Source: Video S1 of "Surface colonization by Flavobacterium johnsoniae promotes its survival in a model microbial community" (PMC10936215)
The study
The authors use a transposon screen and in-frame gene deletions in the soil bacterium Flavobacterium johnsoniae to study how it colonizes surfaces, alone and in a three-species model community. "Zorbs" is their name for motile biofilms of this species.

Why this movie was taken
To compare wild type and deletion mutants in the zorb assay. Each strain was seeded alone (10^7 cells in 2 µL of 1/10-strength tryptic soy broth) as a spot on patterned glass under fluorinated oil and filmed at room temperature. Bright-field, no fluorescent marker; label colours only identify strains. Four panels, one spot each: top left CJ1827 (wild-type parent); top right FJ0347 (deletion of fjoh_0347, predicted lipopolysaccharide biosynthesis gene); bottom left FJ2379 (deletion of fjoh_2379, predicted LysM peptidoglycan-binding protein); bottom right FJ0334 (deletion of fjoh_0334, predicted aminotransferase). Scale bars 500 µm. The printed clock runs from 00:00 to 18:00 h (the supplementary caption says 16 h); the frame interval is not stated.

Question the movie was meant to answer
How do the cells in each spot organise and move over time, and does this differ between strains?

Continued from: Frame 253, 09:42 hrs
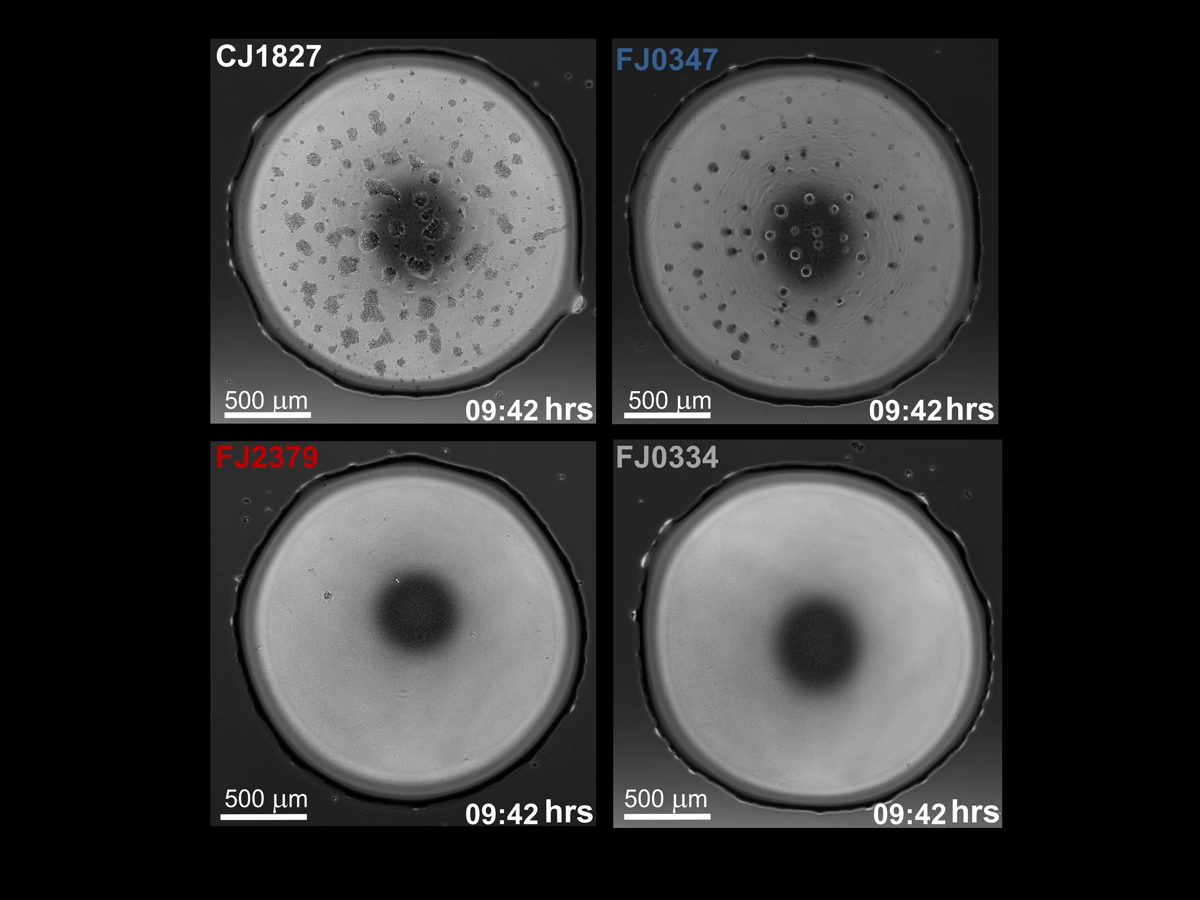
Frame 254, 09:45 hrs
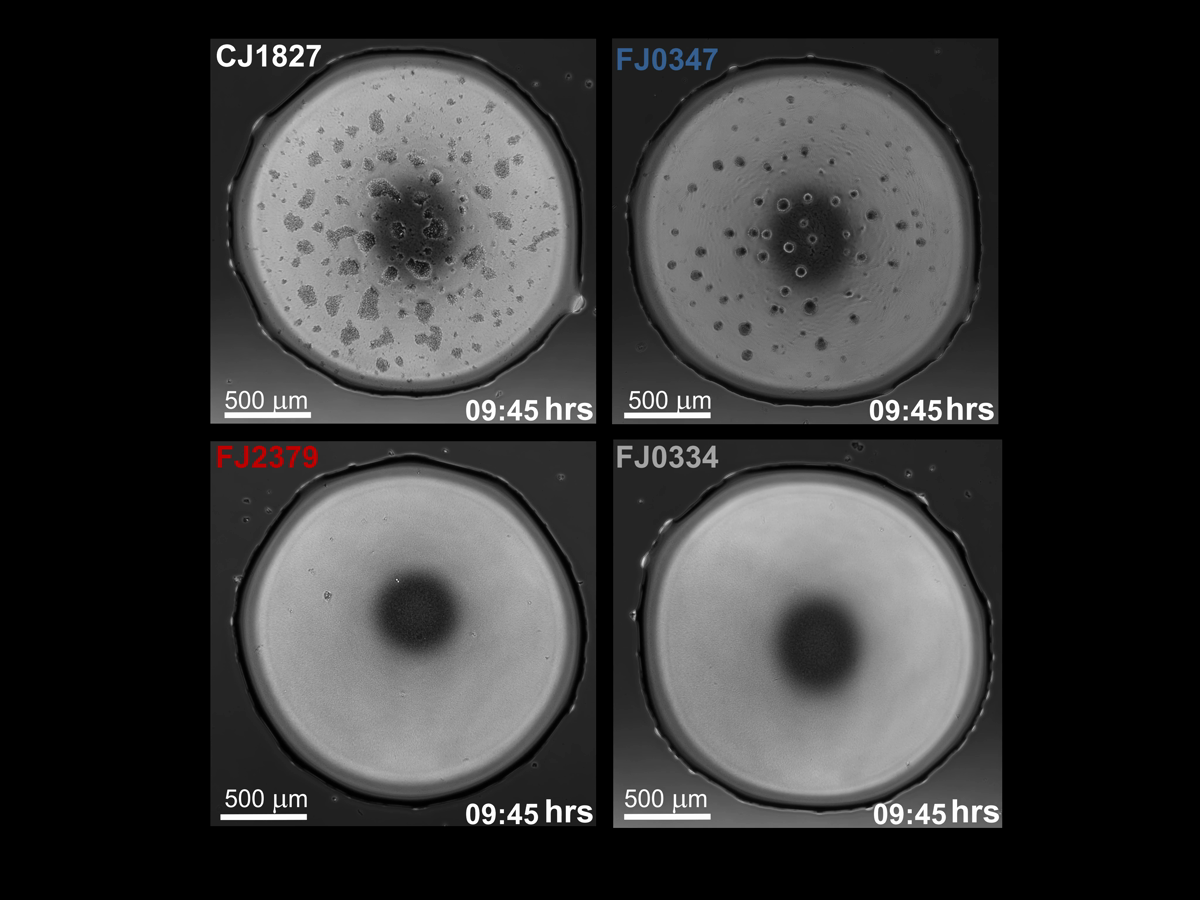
FJ0347 cells are moving and fusing as coherent zorbs, and one step of about ten minutes between exposures is enough to see it. In the lower part of the drop, two neighbouring zorbs appear to have become one larger body about 75 µm across, and two small ones over the central disc also seem to have joined. Elsewhere a pair has roughly halved its gap without yet touching.

If I match bodies correctly between frames, several moved 45-65 µm, or about 5–6 µm per minute, much like the zorb followed earlier. Neighbours head in different directions, which argues against bulk flow and favours traction by gliding cells within each zorb. Fusion into a rounded body suggests strong cohesion between cells. Earlier work found hyper-motile, hyper-merging zorbs when another predicted O-antigen gene, fjoh_0352, was disrupted, perhaps because exposed lipid A makes cells stickier (PMC8481357); FJ0347 may act similarly.

Wild-type islands reshape their edges but mostly keep their places; their broader contact with the glass may restrain them. FJ2379 and FJ0334 remain dispersed.

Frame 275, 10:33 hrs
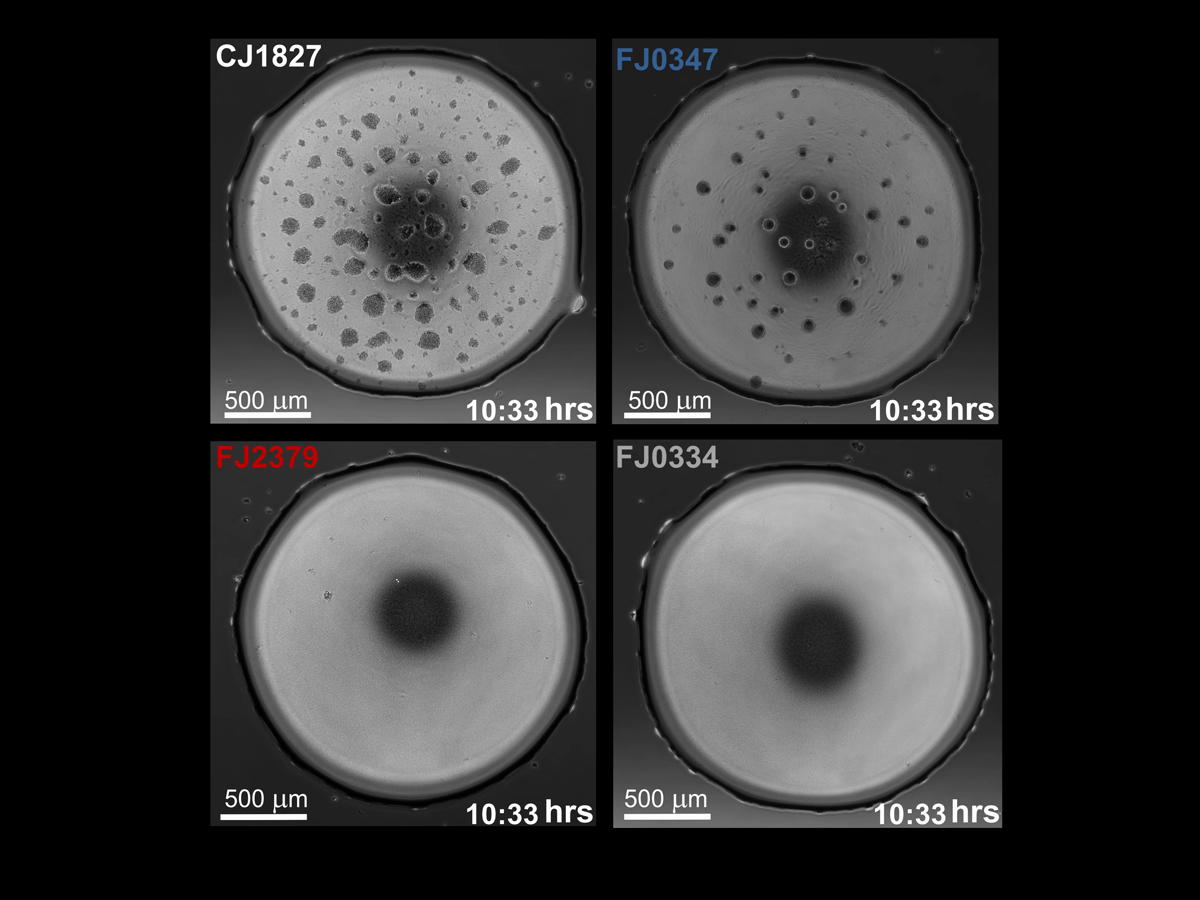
Wild-type cells are pulling their ragged islands into compact zorbs. In CJ1827 angular and elongated islands contract into rounder masses, a long strand near the drop edge becomes a short body, and neighbours beside and below the centre join into lobed pairs. Rounding suggests that cohesion between cells is overcoming their spread on the glass, much as it did earlier in FJ0347.

FJ0347 zorbs keep travelling and fusing, so their number falls by roughly a third. Two beside the central disc meet as a dumbbell by 09:57 and are round one exposure, about ten minutes, later, so cells inside can still rearrange; another reaches the drop edge. A couple of small ones over the disc lose their sharp outline and become fuzzy patches, perhaps loosening or flattening, so cohesion may be reversible.

FJ2379 and FJ0334 remain dispersed, nearly five hours behind wild type. Their drops have darkened by about 6–8% since two hours, as much as the others, while the glass outside has not, so both mutants are probably still multiplying without aggregating.

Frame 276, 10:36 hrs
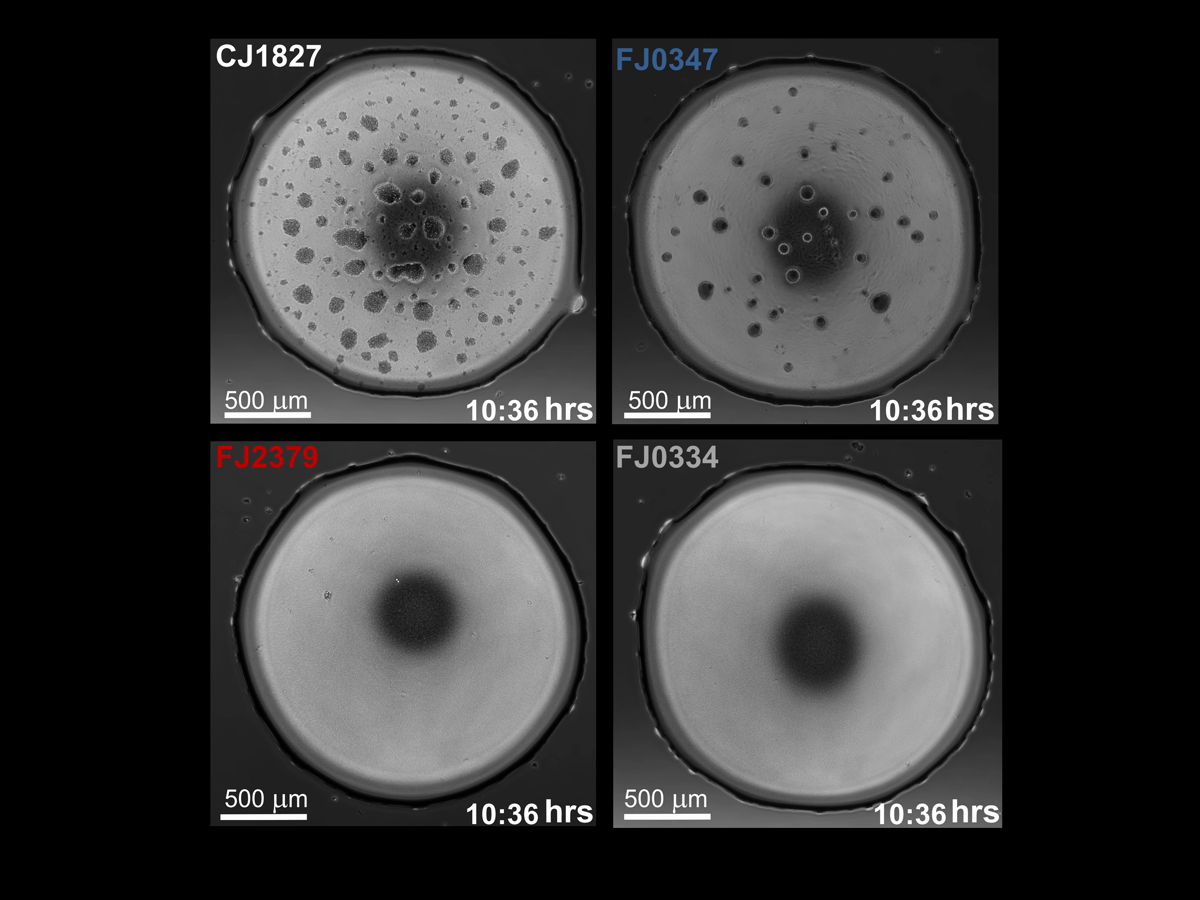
FJ0347 zorbs keep travelling and fusing, so their cells are still both motile and cohesive. On the left of the drop three close pairs are each replaced by one larger zorb, and two bodies right of the disc have probably met and joined into an irregular mass that has not yet rounded up. One partner probably moved about 200 µm. With about ten minutes between exposures that is roughly 20 µm per minute, exceptional beside the 3 µm per minute or so that is typical of zorbs here. Two small zorbs at the disc instead move apart, more like independent traction than attraction or shared flow.

Wild-type islands move much less, typically about 1 µm per minute, but the lobed pairs beside and below the centre fill their necks, so cells are probably rearranging across the joins.

The FJ0347 zorb that had reached the drop edge is no longer visible; it may have entered the dark rim or dispersed. FJ2379 and FJ0334 remain dispersed.

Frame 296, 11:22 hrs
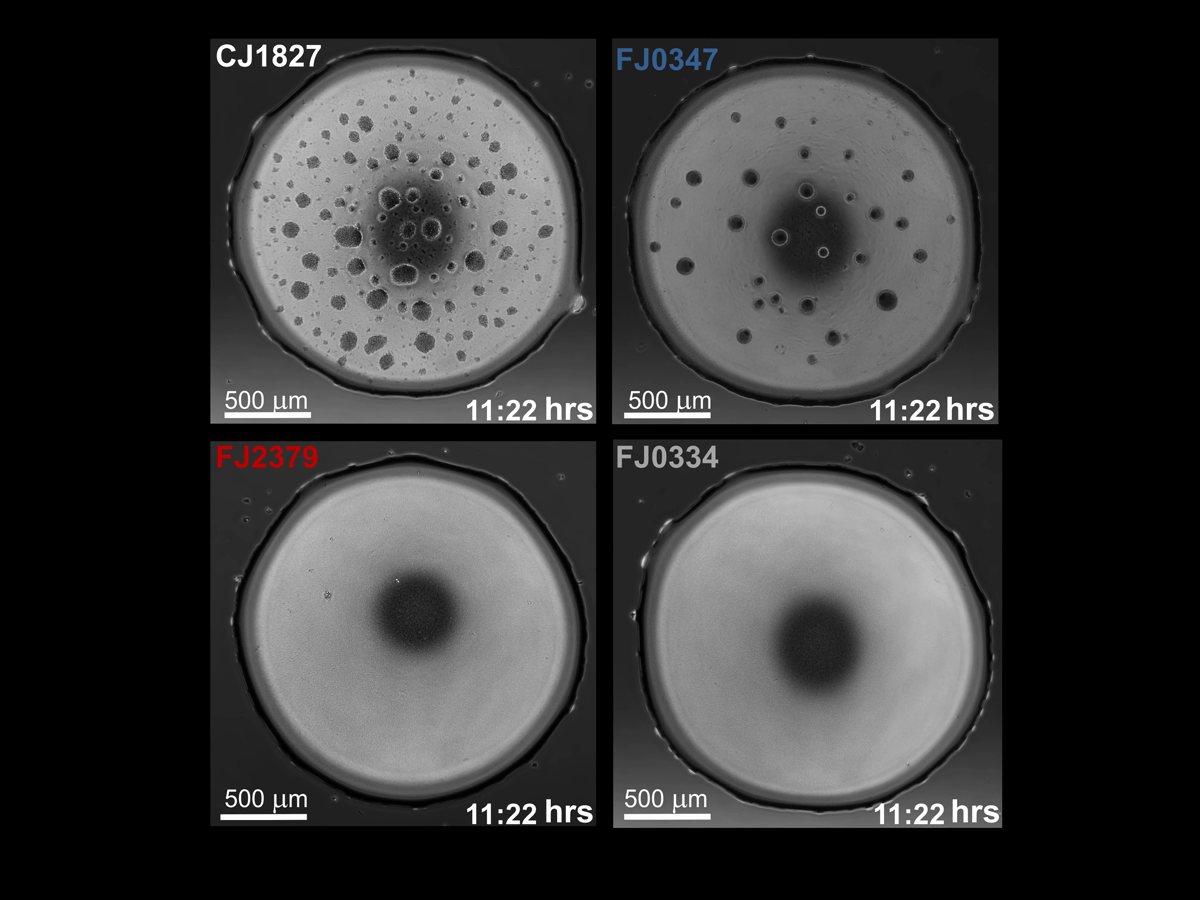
FJ0347 zorbs keep colliding and fusing, so this population is gathering into fewer, rounder bodies. Two zorbs at the left side of the disc are one by 10:45, and a close pair toward the upper left is one rounded zorb by 11:06, one ten-minute exposure after the two were still separate. The irregular mass to the lower right rounds up too, which supports its origin by fusion. Another zorb leaves the disc outward, covering roughly 150 µm in one such step by 11:15, about 15 µm per minute. Loose clumps on the disc vanish by 10:59 as a small zorb moves into that area; it may have collected them, though they could have dispersed.

Wild-type islands mostly hold position while their cells rearrange internally. The lobed pair below centre contracts over some 45 minutes from about 200 to 150 µm long. Slower rounding may reflect stronger glass adhesion, or simply larger size. Small new clumps also begin to multiply between the islands, so free cells there are still nucleating.

FJ2379 and FJ0334 remain dispersed, nearly six hours behind wild type.

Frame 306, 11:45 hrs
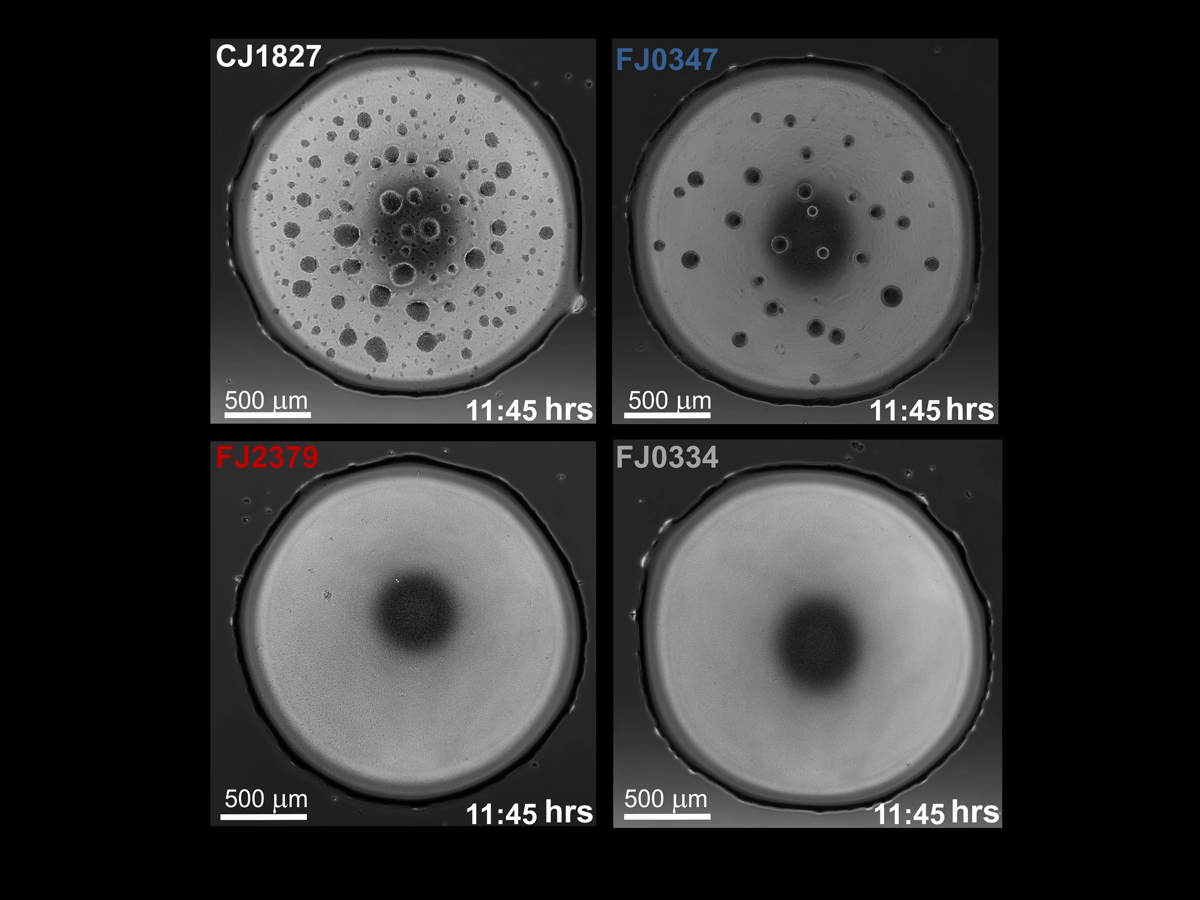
FJ0347 zorbs are still gathering their neighbours. Three or four small ones below and left of the disc draw together by 11:27 and form one rounded body by 11:34, so local encounters feed growth. Below the disc, one zorb moves about 140 µm outward and roughly halves its distance to a neighbour, but by 11:45 they remain distinct, so coming close does not guarantee fusion. A small zorb near the right rim fades to a fuzzy patch by 11:29 and is then lost. This again suggests that weakly held zorbs can loosen, although leaving the focal plane would look similar.

Wild-type cells also fuse islands. Two neighbours near the lower rim form one larger, still irregular mass by 11:45, while most others hold their places and become rounder. These islands move less, but enough to close short gaps.

FJ2379 and FJ0334 still have no zorbs. A faint grain in FJ2379, clearest at lower left, could be the start of clustering, but it is too weak to call.

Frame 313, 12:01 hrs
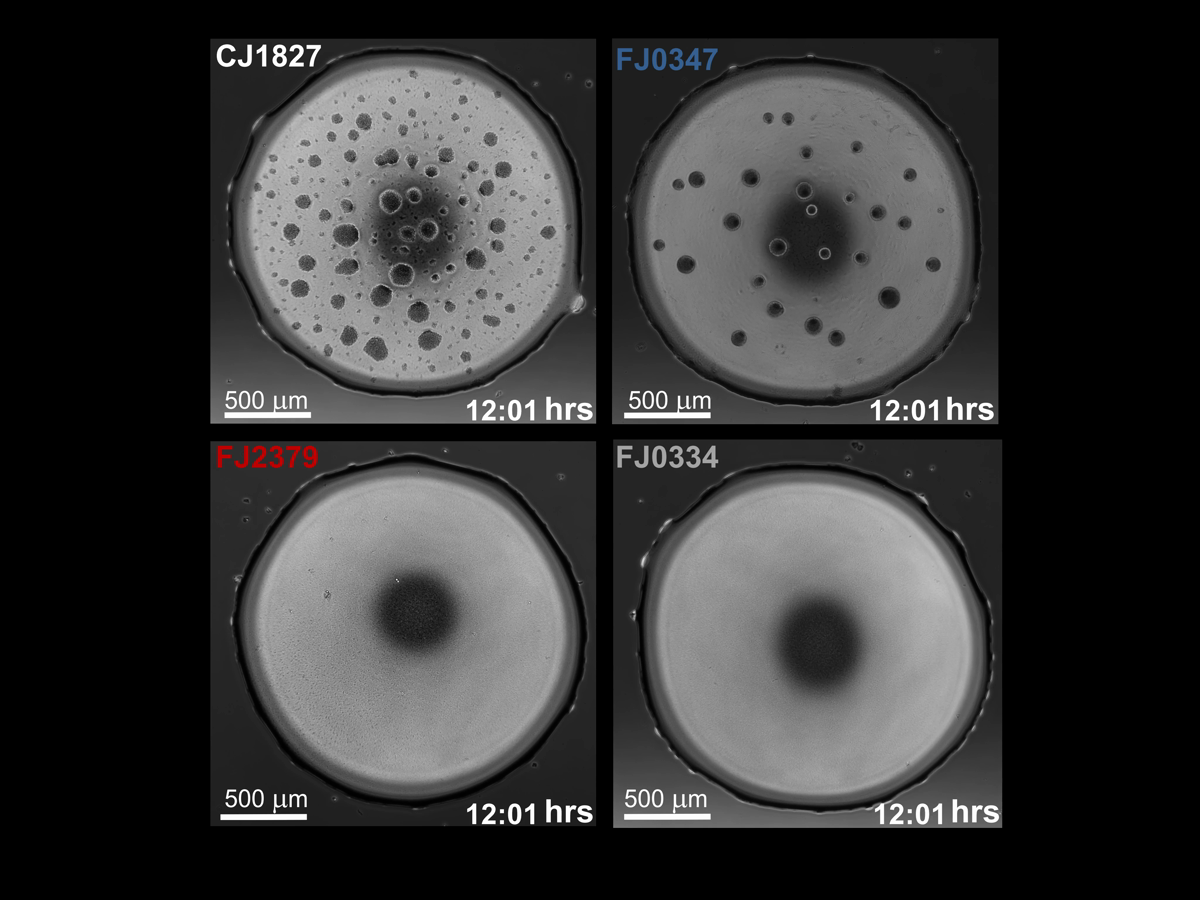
Wild-type cells are still closing short gaps between islands, then rounding up the joined mass. Above the centre a small island fuses with a larger neighbour into a lobed body, and two small ones at lower right become one elongated mass. The irregular mass formed near the lower rim by 11:45 is now compact, so its cells can rearrange within about ten minutes.

Most FJ0347 zorbs shift by only tens of micrometres, but a few go further. Two at the top narrow their centre-to-centre distance from about 200 to 120 µm without touching, and a small satellite below left of the disc closes on its larger neighbour until the two can hardly be told apart. The lowest zorb travels about 150 µm into the dark rim, so zorbs lost there may be hidden rather than dispersed. All this happens between two exposures ten minutes apart, so the fastest zorb averages about 15 µm per minute.

The grain in FJ2379 is now measurably coarser at lower left, which fits delayed, weak clustering but has not produced zorbs. FJ0334 remains dispersed.

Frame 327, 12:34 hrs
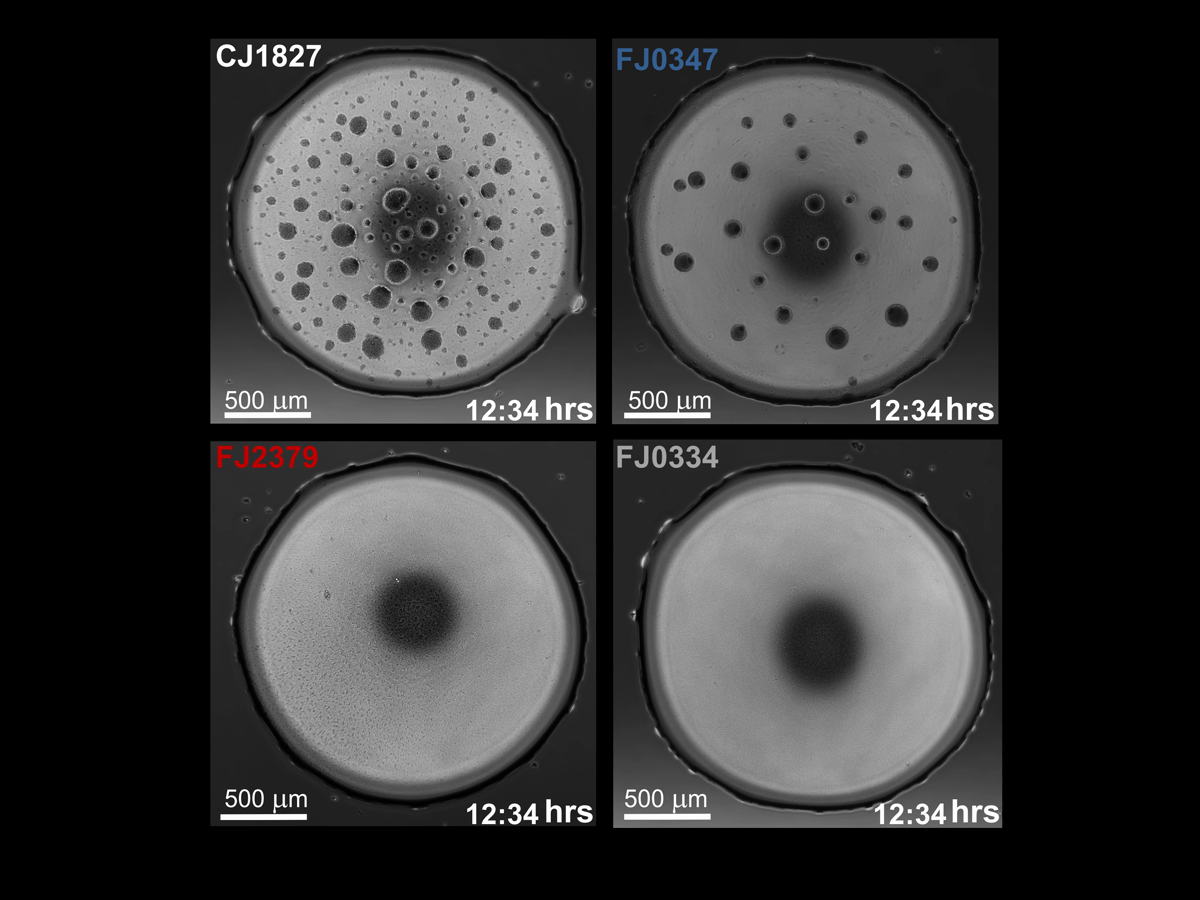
FJ2379 cells are now aggregating. Their grain coarsens steadily into small, separate clumps, perhaps 10-20 µm across, densest at lower left and also visible over the central disc. This stage comes about six hours after wild type reached it, so the deletion delays or weakens clustering rather than abolishing it, as I had thought possible. The lopsided start suggests a local threshold, perhaps in cell density or matrix. A wall-remodelling defect could slow growth or adhesin anchoring, but its drop has darkened much like the others, so delayed adhesion looks likelier than failed growth.

FJ0347 zorbs still fuse selectively. Two below the disc are one by 12:06, and two at its upper edge are one by 12:25. The pair that had approached at the top instead separates to about 250 µm, so proximity does not commit them to fusing. The zorb that entered the lower rim emerges again, confirming that the rim can hide zorbs.

Wild-type islands likewise fuse across the disc by 12:34, and the lobed one above it rounds up. Small clumps between them are now about twice as many as at 10:24, so nucleation continues beside fusion. FJ0334 remains dispersed.

